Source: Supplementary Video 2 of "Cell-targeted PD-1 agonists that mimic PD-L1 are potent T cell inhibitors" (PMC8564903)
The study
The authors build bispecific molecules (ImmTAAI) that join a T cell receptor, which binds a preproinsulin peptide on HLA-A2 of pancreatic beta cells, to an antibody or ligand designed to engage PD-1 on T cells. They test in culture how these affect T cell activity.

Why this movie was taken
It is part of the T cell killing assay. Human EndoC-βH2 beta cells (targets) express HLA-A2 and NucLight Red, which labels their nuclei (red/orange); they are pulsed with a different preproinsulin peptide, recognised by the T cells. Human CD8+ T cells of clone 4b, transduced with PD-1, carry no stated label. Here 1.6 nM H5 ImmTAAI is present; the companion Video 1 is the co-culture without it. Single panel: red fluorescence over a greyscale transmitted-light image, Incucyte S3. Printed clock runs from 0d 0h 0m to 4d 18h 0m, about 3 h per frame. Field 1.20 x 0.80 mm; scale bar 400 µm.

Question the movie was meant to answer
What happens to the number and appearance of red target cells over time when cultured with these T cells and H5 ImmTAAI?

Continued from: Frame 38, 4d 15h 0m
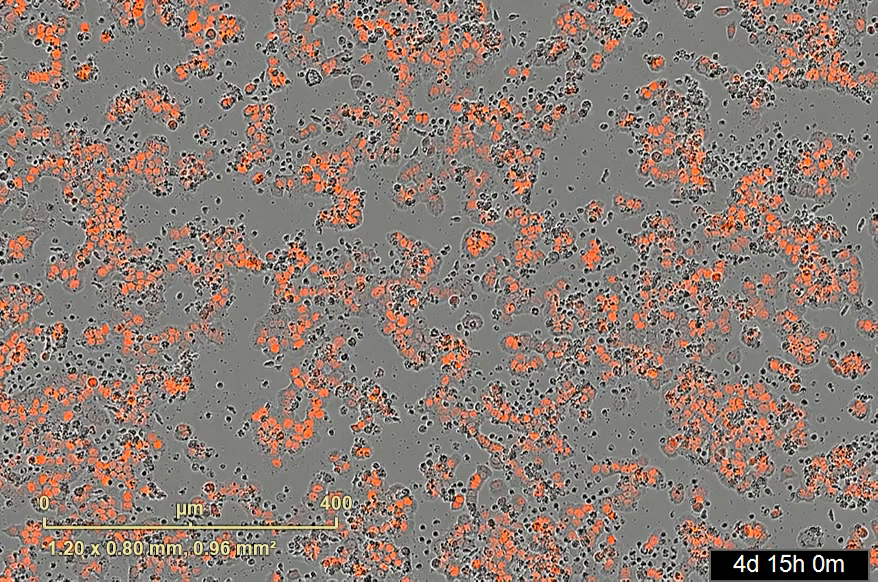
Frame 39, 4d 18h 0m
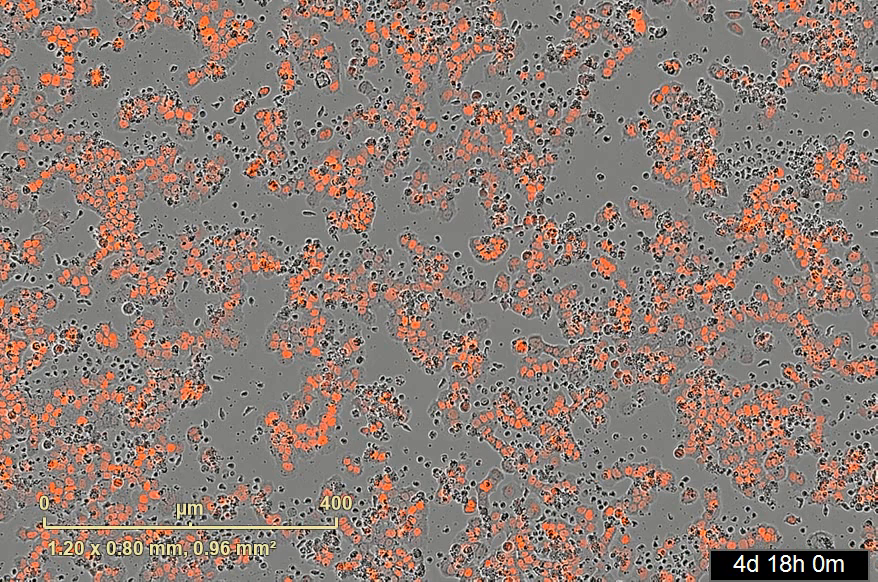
The beta cells end the assay alive, attached and still dividing. NucLight Red rises by about 7% over these last 3 h, to 14.5% of the field, nearly twice its starting cover. One round, refractile labelled target left of the ring above the scale bar is replaced by two bright, flat nuclei side by side where a large nucleus had lain before it rounded, so it probably divided rather than died. Another labelled cell now looks round nearby.

The islands are quieter than before: the ring keeps its nuclei and pale border, and the T cell-crowded bridge left of centre still holds. In the upper left-centre of the culture, a compact target group relaxes into separate, smooth nuclei, probably by easing contractile tension, though slightly sharper focus could contribute.

Probable T cells still reposition on bare ground, but most are now small and round, which suggests reduced activity. In the companion well without H5 the targets end as compact, scattered clumps covering about 3% of the field, two-thirds of their start. Better survival with H5 fits PD-1 restraint, although that well began with fewer targets.

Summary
HLA-A2 on the beta cells should present both the pulsed peptide, which the clone 4b T cells recognise, and a second preproinsulin peptide that H5 docks on. H5 should thereby engage PD-1 on any attached T cell and, as in other work, damp its receptor signalling.

At 0d 0h targets were scattered and many were spread. By about 3 h most had rounded or clumped, and by 15 h they sat in mixed clusters with fewer, broken-looking NucLight Red patches. Label was lowest at about 1d 0h, then climbed almost without pause. Islands joined, split and re-formed, with small unlabelled cells, probably T cells, crowding them throughout. Some islands re-spread with pale margins by 3d 21h, and by 4d 18h they formed broad networks. Single targets appeared to divide at 3d 12h, 4d 3h and 4d 15h. One target that stayed round from about 2d 12h to 3d 6h then disappeared, a probable death.

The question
Labelled targets fell, then more than recovered. NucLight Red covered about 7.6% of the field at 0d 0h, 4.8% at 1d 0h and 14.5% at 4d 18h; distinguishable nuclei went from roughly 700 to 360 to 1,060. Clumping and overlying cells make the early fall look larger than it was, and unmasking adds to the later rise. Isolated nuclei did not enlarge, so nuclear swelling is not the cause. Their appearance went from scattered cells, to compact clumps with broken label, to wide islands of round, closely set nuclei.

Without H5 (Video 1), label fell from 4.6% to 1.4% by about 1d 6h and recovered only to 3.1%, in compact clumps. Relative to its start, that well kept about a third at its minimum and two-thirds at the end; with H5 the figures were about three-fifths and nearly double. This supports protection by H5, strongest in the first day. It is one well each, and the well without H5 began with fewer targets, so its T cell to target ratio may have been higher. In another study of the same cells, a preproinsulin-directed PD-1 agonist suppressed killing and preserved beta cell growth, whereas an untargeted one did not (PMC13041756).

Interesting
First, label doubled about every 63 h after 1d 0h, faster than the roughly 5 days reported for EndoC-βH2 (PMC4178124). Division occurs, but at that published rate it would give only about 1.7-fold by the end, against the threefold seen. T cells uncovering nuclei probably supply some of the rest. I am confident of the rise and unsure of the shares. EdU labelling, nuclear counts and a targets-only well would separate them.

Second, the fall stopped at about one day in both wells, so H5 cannot be the only reason. Free unlabelled cells also became smaller and rounder in both, and fewer lay on bare ground, which suggests that T cell activity or peptide faded generally. H5 may matter mainly by limiting loss before then. I am moderately confident. Re-pulsing peptide or adding fresh T cells at day 2, with a caspase-3/7 reporter and a granzyme B assay, would test this.

Third, islands joined and split repeatedly while probable T cells crowded their junctions. Contractile tension and cadherin adhesion probably drive this, and T cells may wedge cells apart. I am confident of the remodelling but not of the T cell role. Labelled T cells, faster imaging, a targets-only control and a myosin inhibitor such as blebbistatin would test it.

